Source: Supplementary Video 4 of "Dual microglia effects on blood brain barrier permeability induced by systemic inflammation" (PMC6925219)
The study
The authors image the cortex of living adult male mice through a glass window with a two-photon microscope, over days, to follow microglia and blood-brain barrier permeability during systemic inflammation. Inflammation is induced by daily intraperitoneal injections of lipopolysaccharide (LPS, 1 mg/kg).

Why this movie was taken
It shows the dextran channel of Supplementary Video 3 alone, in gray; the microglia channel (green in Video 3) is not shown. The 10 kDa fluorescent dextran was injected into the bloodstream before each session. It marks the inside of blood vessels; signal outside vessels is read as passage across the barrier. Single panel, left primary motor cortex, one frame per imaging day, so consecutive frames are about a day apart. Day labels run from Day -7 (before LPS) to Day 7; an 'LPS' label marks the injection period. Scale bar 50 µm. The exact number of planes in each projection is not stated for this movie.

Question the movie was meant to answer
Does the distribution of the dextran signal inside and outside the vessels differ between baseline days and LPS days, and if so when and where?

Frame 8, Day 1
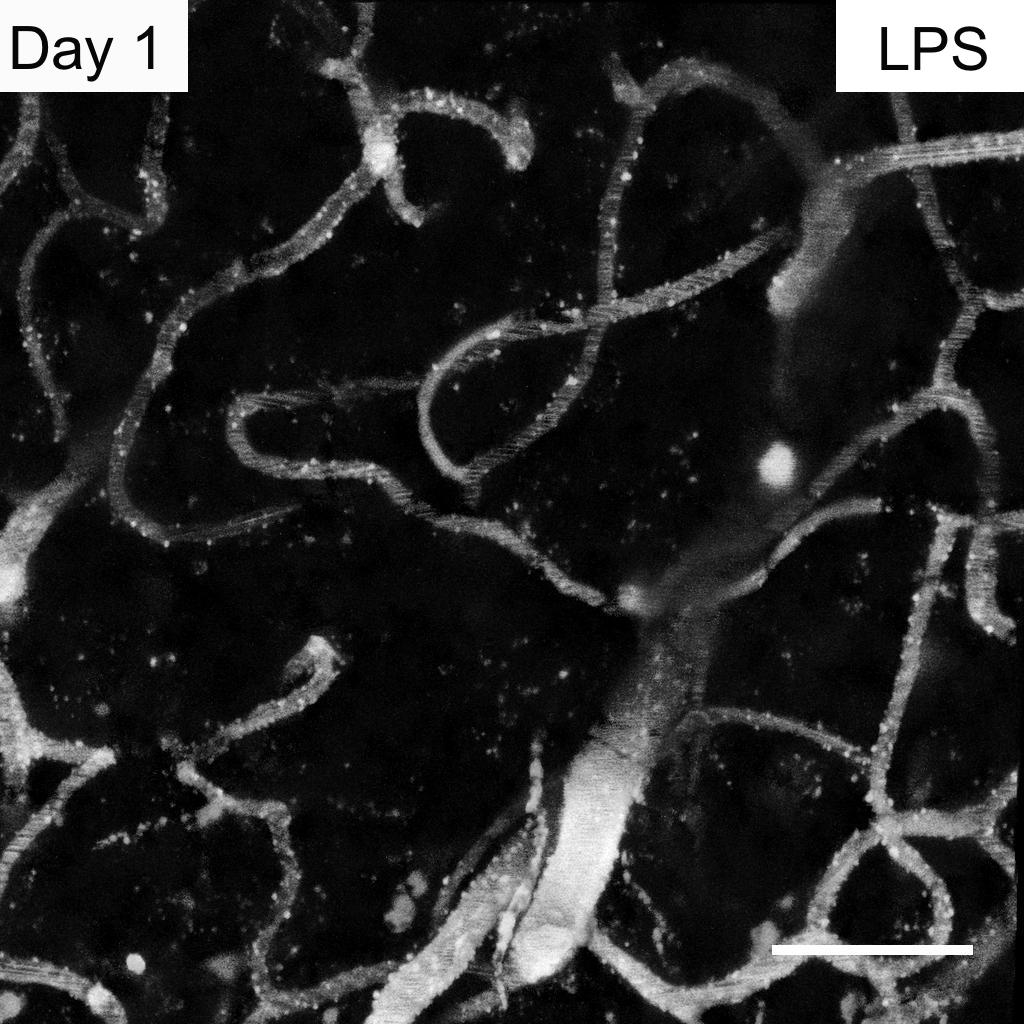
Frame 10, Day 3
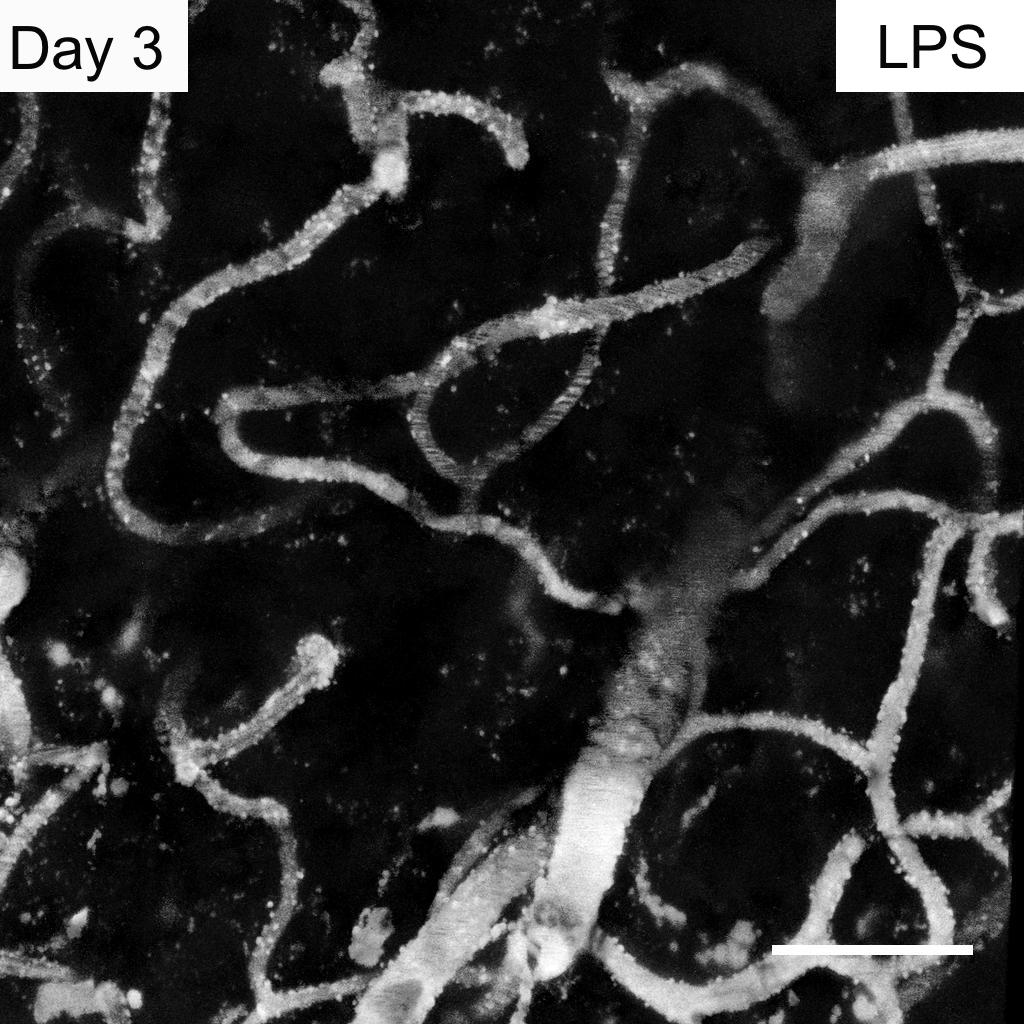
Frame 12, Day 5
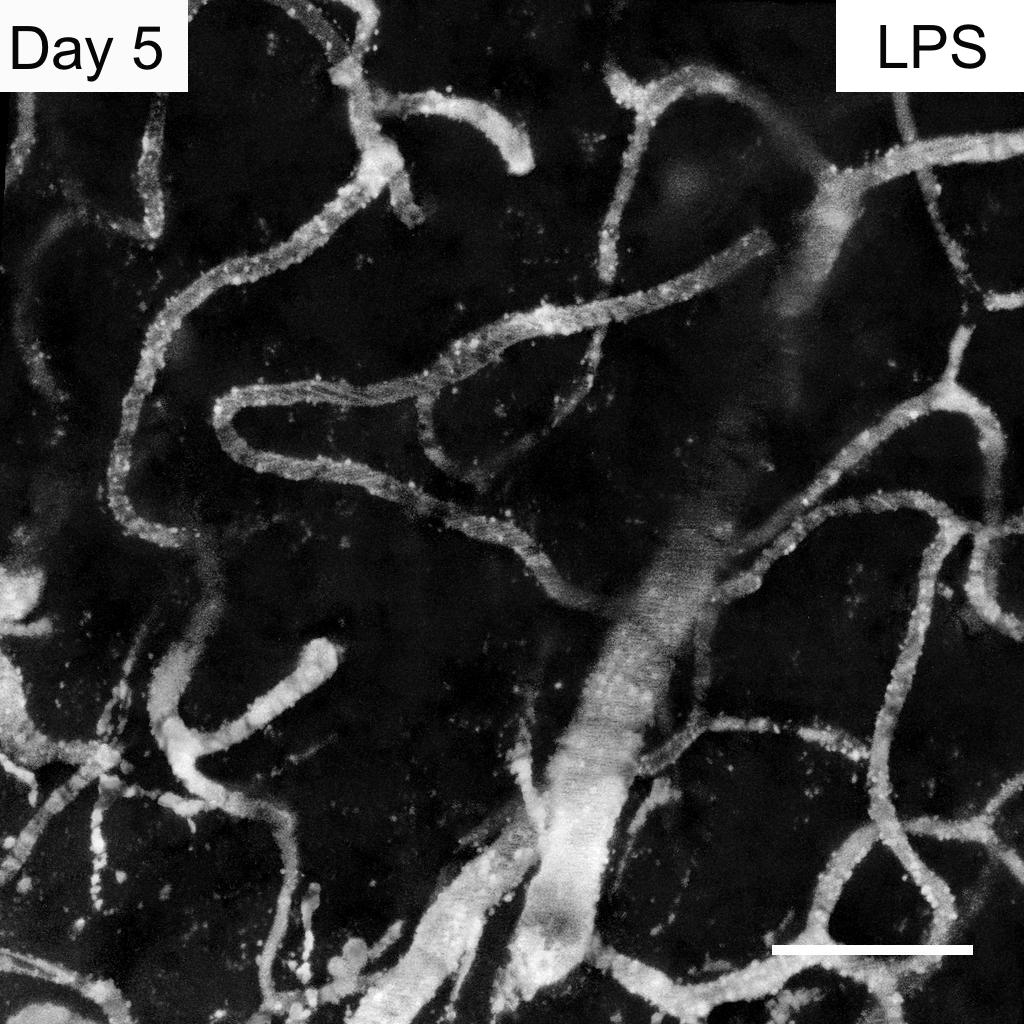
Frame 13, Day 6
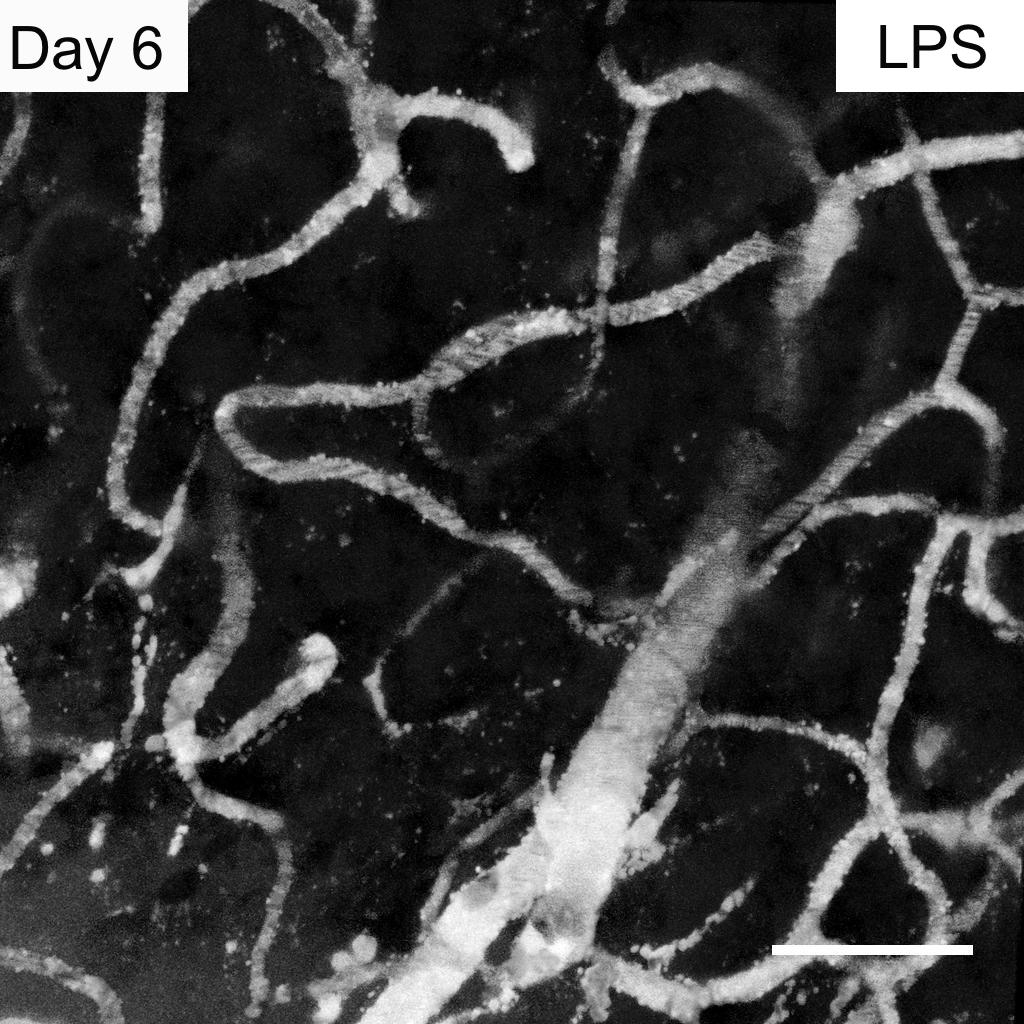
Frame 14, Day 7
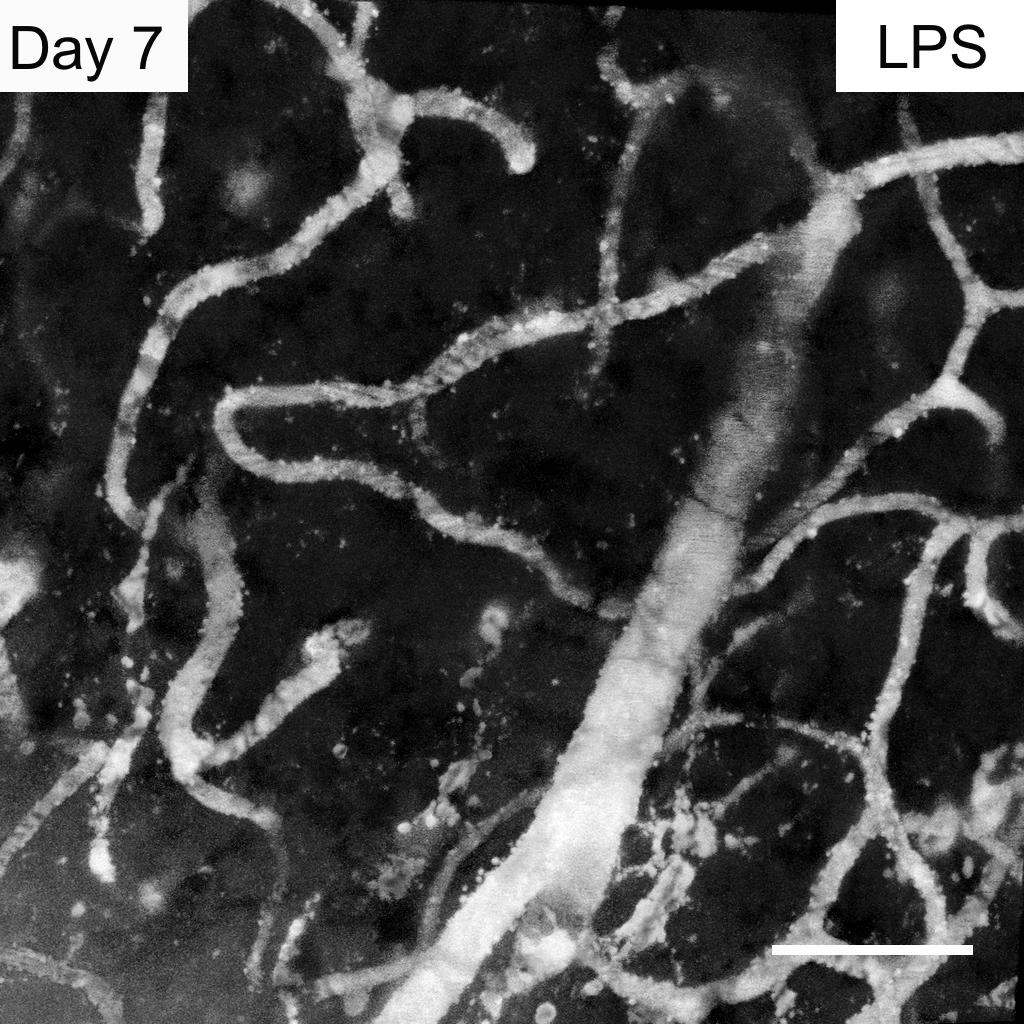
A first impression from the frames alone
Dextran-rich beaded strings enlarge into a lobulated cellular network that is not microglia-marker rich. Seen: beaded strings flank vessels on Day 5, clusters lie beside the lower trunk on Day 6, and on Day 7 a lobulated network about 40 µm long includes an elongated body with a dextran-poor core. From the notes: the companion movie shows no microglia marker enrichment in its main lobes. Known: border macrophages and some leptomeningeal cells internalize dextran. Inference: a non-microglial scavenger population collects or expands at venules as leakage peaks, and may take up escaped dextran. Smaller strings before LPS show that the population is not LPS-specific.

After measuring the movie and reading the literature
Tracer-filled bodies beside brain vessels, identity unproven
Beaded, tracer-filled bodies, most of them not rich in the microglial green label, lie beside cortical vessels before and during inflammation; they may be dextran-eating perivascular macrophages, but no stain was done and their apparent growth on one day cannot be separated from a change in the imaged tissue slice.

The tests that would identify these bodies cannot be run on this material: there is no stain for macrophage or lymphatic markers, no depth stack and no second tracer colour. Cell identity, uptake and movement therefore remain untested.

What is seen is narrower. Beaded and lobed dextran-bright bodies lie outside vessels in this field before and during LPS. On Day 7, right of the lower trunk, a lobulated piece about 35 by 16 um lies beside an elongated piece about 25 by 10 um. Both are visible in the gray movie and in Video 3.

Steady enlargement from Day 5 is not confirmed. Scaled to vessel brightness, area right of the trunk is 34, 122 and 350 um2 on Days 5, 6 and 7, against up to 130 before LPS. Day 7 is the highest of 14 days in 3 of 4 regions, but not in the upper field, where Day -5 is higher. Near the trunk only 4-18% of area overlaps the previous day on Days 5-7, though on Day -3 the overlap was 96%. So some bodies persist and others move, renew or enter the imaged slab.

The slab itself appears to change: two baseline loops fade to 0.28 and 0.14 of vessel brightness by Day 7, while a left vessel rises from at most 0.13 to 0.90. Altered flow is a possible alternative. The jump rests on one day of one recording, and Video 1, a second LPS recording, shows similar strings already on Days -1 and 1 without a measured rise. The saline movie shows none by eye but apparently lies at another depth.

Microglial green is not significantly enriched in pooled bodies on 14 of 14 days. In a control selected for green, the test reads three to six times background. Of 4 Day 7 trunk pieces larger than 10 um2, 3 are below the pooled null, but the elongated body is above it (76.8 against 68.9), and on Days 5-6 green matches background. The claim therefore holds for the lobulated piece and the pool, not clearly for the elongated body.

The simplest inference is GFP-low perivascular macrophages. The nearest opened paper found such CX3CR1-negative cells taking up 10 kDa dextran in this reporter mouse. What would be new is only the live, multi-day view after intravenous dextran. Fig. 2 and the passages read do not describe these bodies; the other figures were not opened. Verdict: real bodies, plausible known cell type, unproven late increase.

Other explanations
(1) Changed imaging slab as a contributor to the Day 7 jump, about 65%, not exclusive of the others. For: the left loop falls from 0.50-0.79 of vessel brightness at baseline to 0.26-0.34 on Days 3-7; the lower loop from 0.38-0.65 to 0.14; a left vessel rises from 0.05-0.13 to 0.90 (map). Against: altered flow or vessel change could do the same, and no depth series shows the bodies at another plane.
(2) Free dextran trapped in a perivascular space, about 18%. For: it follows vessels; Day 7 haze at the right trunk is 0.161 of vessel brightness against 0.052-0.071 at baseline. Against: discrete beads and lobes, and presence before LPS.
(3) Microglia with dextran or weak reporter, about 12%. For: the elongated body is above the green null; in Video 1 Days 6-7 strings wrap a green cell. Against: 3 of 4 Day 7 trunk pieces below null, with a sensitive control.
(4) Leptomeningeal lymphatic endothelial cells, about 7%. For: they take up 10 kDa dextran. Against: they lie in the leptomeninges, while the stated analysis depth is 100-200 um; this movie's depth is not stated.
(5) Autofluorescent debris or stalled capillary pieces, about 8%. Against autofluorescence: it should also show in green (inference). Stalled pieces are not excluded.

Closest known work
Nearest, PMC9712536 (passages opened): in Cx3cr1-GFP mice, CX3CR1-negative Lyve1+ perivascular macrophages take up 10 kDa dextran as CX3CR1+ ones do. Same reporter and tracer size; differs in ventricular injection, fixed tissue at 10 min and no LPS time course. Left as new, if identity were proved: seeing such bodies live across days after intravenous dextran, in two LPS recordings.
PMC6989586 (passages opened): mouse leptomeningeal lymphatic endothelial cells take up 10 kDa dextran from the cisterna magna.
PMC10217139 (passages opened): two-photon Cx3cr1-EGFP and 70 kDa dextran after LPS; passages read do not mention dextran-filled strings.
PMC5423774 (abstract only): zebrafish perivascular scavengers likened to Mato cells. PMC13171100 (abstract only): chronic two-photon imaging of mouse meningeal macrophages.

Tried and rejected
Video 3 red as the dextran measure: rejected, it contains about 0.24-0.31 of the green signal; the gray movie is nearly uncorrelated with green (-0.08 to 0.02). Fixed-threshold counts in Videos 1-3: weak, because area follows vessel brightness and includes newly appearing vessels. They went partly against my reading: Video 3 rises to 63.8 per 1000 um2 on Day 7 against at most 25.5 before LPS, at only somewhat brighter vessels (117 against 100), while Video 1 does not rise (44.7 on Day -7, 32.7 on Day 7) and the saline movie reaches 39.1 on Day -1, its brightest day. A check printed no numbers and was rerun as a check. In the depth proxies, the left-arc box rises again to 0.63 on Day 7 and the trunk-top box reads 1.29 on Day 1; both are entered by other bright objects and were set aside. My first report said green was at or below null on Days 5-7 throughout; that was wrong for the right trunk on Days 5-6 and for the elongated Day 7 body, and is corrected here.

